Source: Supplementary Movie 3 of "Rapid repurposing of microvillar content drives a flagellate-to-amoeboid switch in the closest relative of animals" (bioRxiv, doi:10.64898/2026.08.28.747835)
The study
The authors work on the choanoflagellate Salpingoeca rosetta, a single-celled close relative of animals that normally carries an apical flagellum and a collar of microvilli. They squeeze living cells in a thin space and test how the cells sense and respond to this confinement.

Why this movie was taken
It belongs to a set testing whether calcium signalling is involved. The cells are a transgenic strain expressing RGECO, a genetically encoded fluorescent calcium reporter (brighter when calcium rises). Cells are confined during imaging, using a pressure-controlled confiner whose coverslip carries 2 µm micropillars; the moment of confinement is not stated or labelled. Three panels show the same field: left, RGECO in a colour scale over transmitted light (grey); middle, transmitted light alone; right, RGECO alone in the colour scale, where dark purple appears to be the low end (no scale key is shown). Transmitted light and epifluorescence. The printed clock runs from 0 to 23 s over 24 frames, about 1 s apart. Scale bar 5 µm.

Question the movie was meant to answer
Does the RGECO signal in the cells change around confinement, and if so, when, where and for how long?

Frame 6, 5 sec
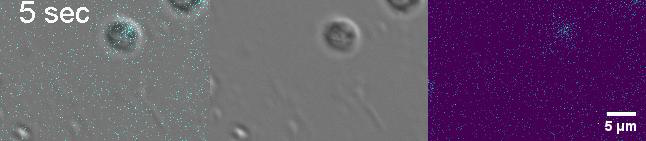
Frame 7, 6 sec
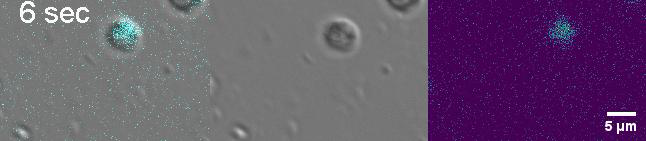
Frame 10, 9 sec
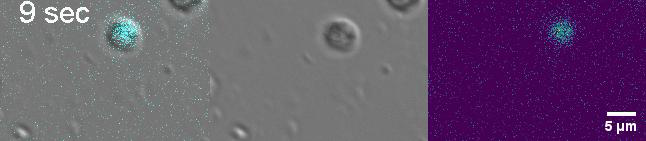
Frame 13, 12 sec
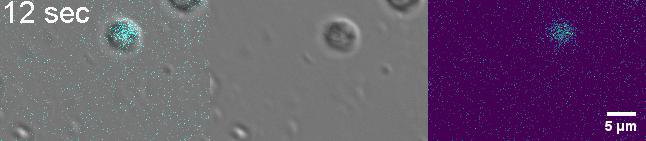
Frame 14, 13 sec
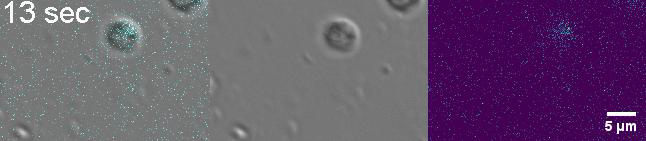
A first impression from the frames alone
A single transient rise in cytosolic calcium follows the field-wide disturbance by about one second. Seen: RGECO is a faint haze through 5 s, bright over much of the cell at 6 s, maximal at about 8 s, still raised at 12 s, near rest from 13 s and at rest by about 16 s. Particles and focus change across the field at 4-5 s, just before the rise. Established: RGECO brightens when calcium binds. Inference: the onset of squeezing triggers calcium entry or release in a choanoflagellate, so fast mechanical calcium signalling may be shared with animals. It rests on one cell, and the moment of confinement is not labelled.

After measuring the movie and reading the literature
Squeezing triggers a brief calcium pulse
In one of the two visible cells of an animal relative, a calcium reporter lights up one to two seconds after the field is disturbed by squeezing and dims after about seven seconds; the authors already report this response and plot it in 20 other cell traces.

The first reader saw a choanoflagellate brighten with the calcium reporter RGECO about a second after the field was disturbed, and inferred that squeezing triggers a calcium signal. The observation holds for one of the two visible cells, and the reading is the stated result of the source paper.

Three tests that the causal claim needs cannot be run here: a calcium-insensitive fluorophore, a sham flow or pressure step, and the confiner pressure log. The trigger is therefore inferred.

What is seen: the main cell rests at 7.6-9.7 display units through 5 s, jumps to 40 at 6 s, peaks at 57 at 8 s, is 32 at 12 s, 13 at 13 s and back at baseline by 16 s. The peak is 57 baseline SDs; 0 of 184 background discs rise. A blurred ring at 4 s, then particle streaks and refocus at 5 s, come first, while fluorescence is still at rest.

What goes against it: a second, edge-cut cell is fluorescent but does not pulse. That weakens generality but also argues against a field-wide optical artefact. The transmitted-light panel is one image repeated from 6 s, so focus and blebbing cannot be followed. Displayed background drops as the cell brightens (r = -0.96), so amplitudes are not quantitative.

No other movie that I opened shows RGECO under confinement. Movie 4 shows the reporter responding to ionomycin, with a simultaneous step in background.

The paper supplies the numbers this movie lacks. By eye on Fig. 2C, 5 of 20 cells turn bright within about 5 s of the confinement line and roughly 12 of 20 reach at least green; most others rise later. With EGTA and BAPTA-AM, 8 of 9 cells respond within about 3 s. Unconfined pulses are short and asynchronous, and ruthenium red strongly reduces the confined ones. One caution about the figure: dark columns cross most cells at the confinement line and again at about 16-17 s, suggesting focus or illumination steps in those data too.

The paper gives 2-3 s per pulse; this cell stays high for about 7 s, perhaps two fused pulses. With one cell that is a caveat, not a discovery.

Outside the preprint, the nearest result I opened is the Dictyostelium response to load, slower and dependent on Piezo and external calcium. The 2021 paper on this species had concluded that calcium did not appear to be required. Nothing biological is left as new: the finding is real, but it is what the movie was published to show.

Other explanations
1. Focus or thickness artefact (about 6%). For: focus changes at 5 s; no focus check is possible after 6 s; common dark columns in Fig. 2C. Against: fluorescence is still at baseline at 5 s, after the refocus; it returns to the original level by 16 s; the fluorescent neighbour does not rise; radial profile not clearly altered, though noisy at rest.
2. Coincident spontaneous pulse (about 4%). For: unconfined cells pulse (Fig. 2A), and only 1 of 2 cells responds here. Against: those last <1 s and are weak according to the paper; this one stays high about 7 s and starts 1-2 s after the disturbance.
3. Display or compression artefact (<1%). Against: background changes the other way; 0 of 184 discs rise.
4. Flow or shear during closure rather than compression (about 15%, within the main explanation). Particles streak at 5 s; no sham-flow control in the passages and figures read.
5. pH or other non-calcium effect on RGECO: not tested in what was read; made unlikely by the ionomycin and ruthenium red results.

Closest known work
Nearest is the source preprint itself. Nearest other papers:
PMC7895527 (eLife 2021, relevant passages opened): same species and switch; no effect of EGTA/BAPTA-AM on blebbing, concluded calcium did not appear to be required; no calcium reporter in the passages found. The preprint revises this.
PMC7007555 (PNAS 2020, passages opened): load on Dictyostelium causes a transient cytosolic calcium rise with the switch to blebs. Differs: slower (about 20-25 s), needs extracellular calcium and Piezo.
PMC9300675 (Sci Rep 2022, passages opened): mechanically induced calcium bursts in Dictyostelium slugs; multicellular, not confinement.
PMC12338549 (seen in search only): Piezo1 and calcium in confined melanoma cells.
Not found in PMC by my searches, known only from the preprint: Colgren & Burkhardt 2025, Lomakin 2020, Venturini 2020.
Left as new beyond the preprint: nothing biological; only file caveats (frozen transmitted light, frame-dependent display).

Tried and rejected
Background discs for a field-wide rise: 0 of 184 rise. Repeated frames: transmitted light frozen from 6 s, fluorescence not. Radial profile for focus: no clear change, noisy at rest. Neighbour cell: first judged too dim (box partly off the cell); re-measured against 180 reference boxes it is clearly fluorescent and does not pulse, so it now counts as a non-responder, with the caveat that only an edge is visible. Two-pulse reading of the 10 s dip: survives background rescaling (60, 40, 50, 37 at 9-12 s) but rests on one frame in one cell, so not claimed. Movies 1, 2, 8 and 9 are not RGECO recordings and cannot test the pulse. Fig. 2C and S5I counts are by eye from the published heatmaps, not from raw data.

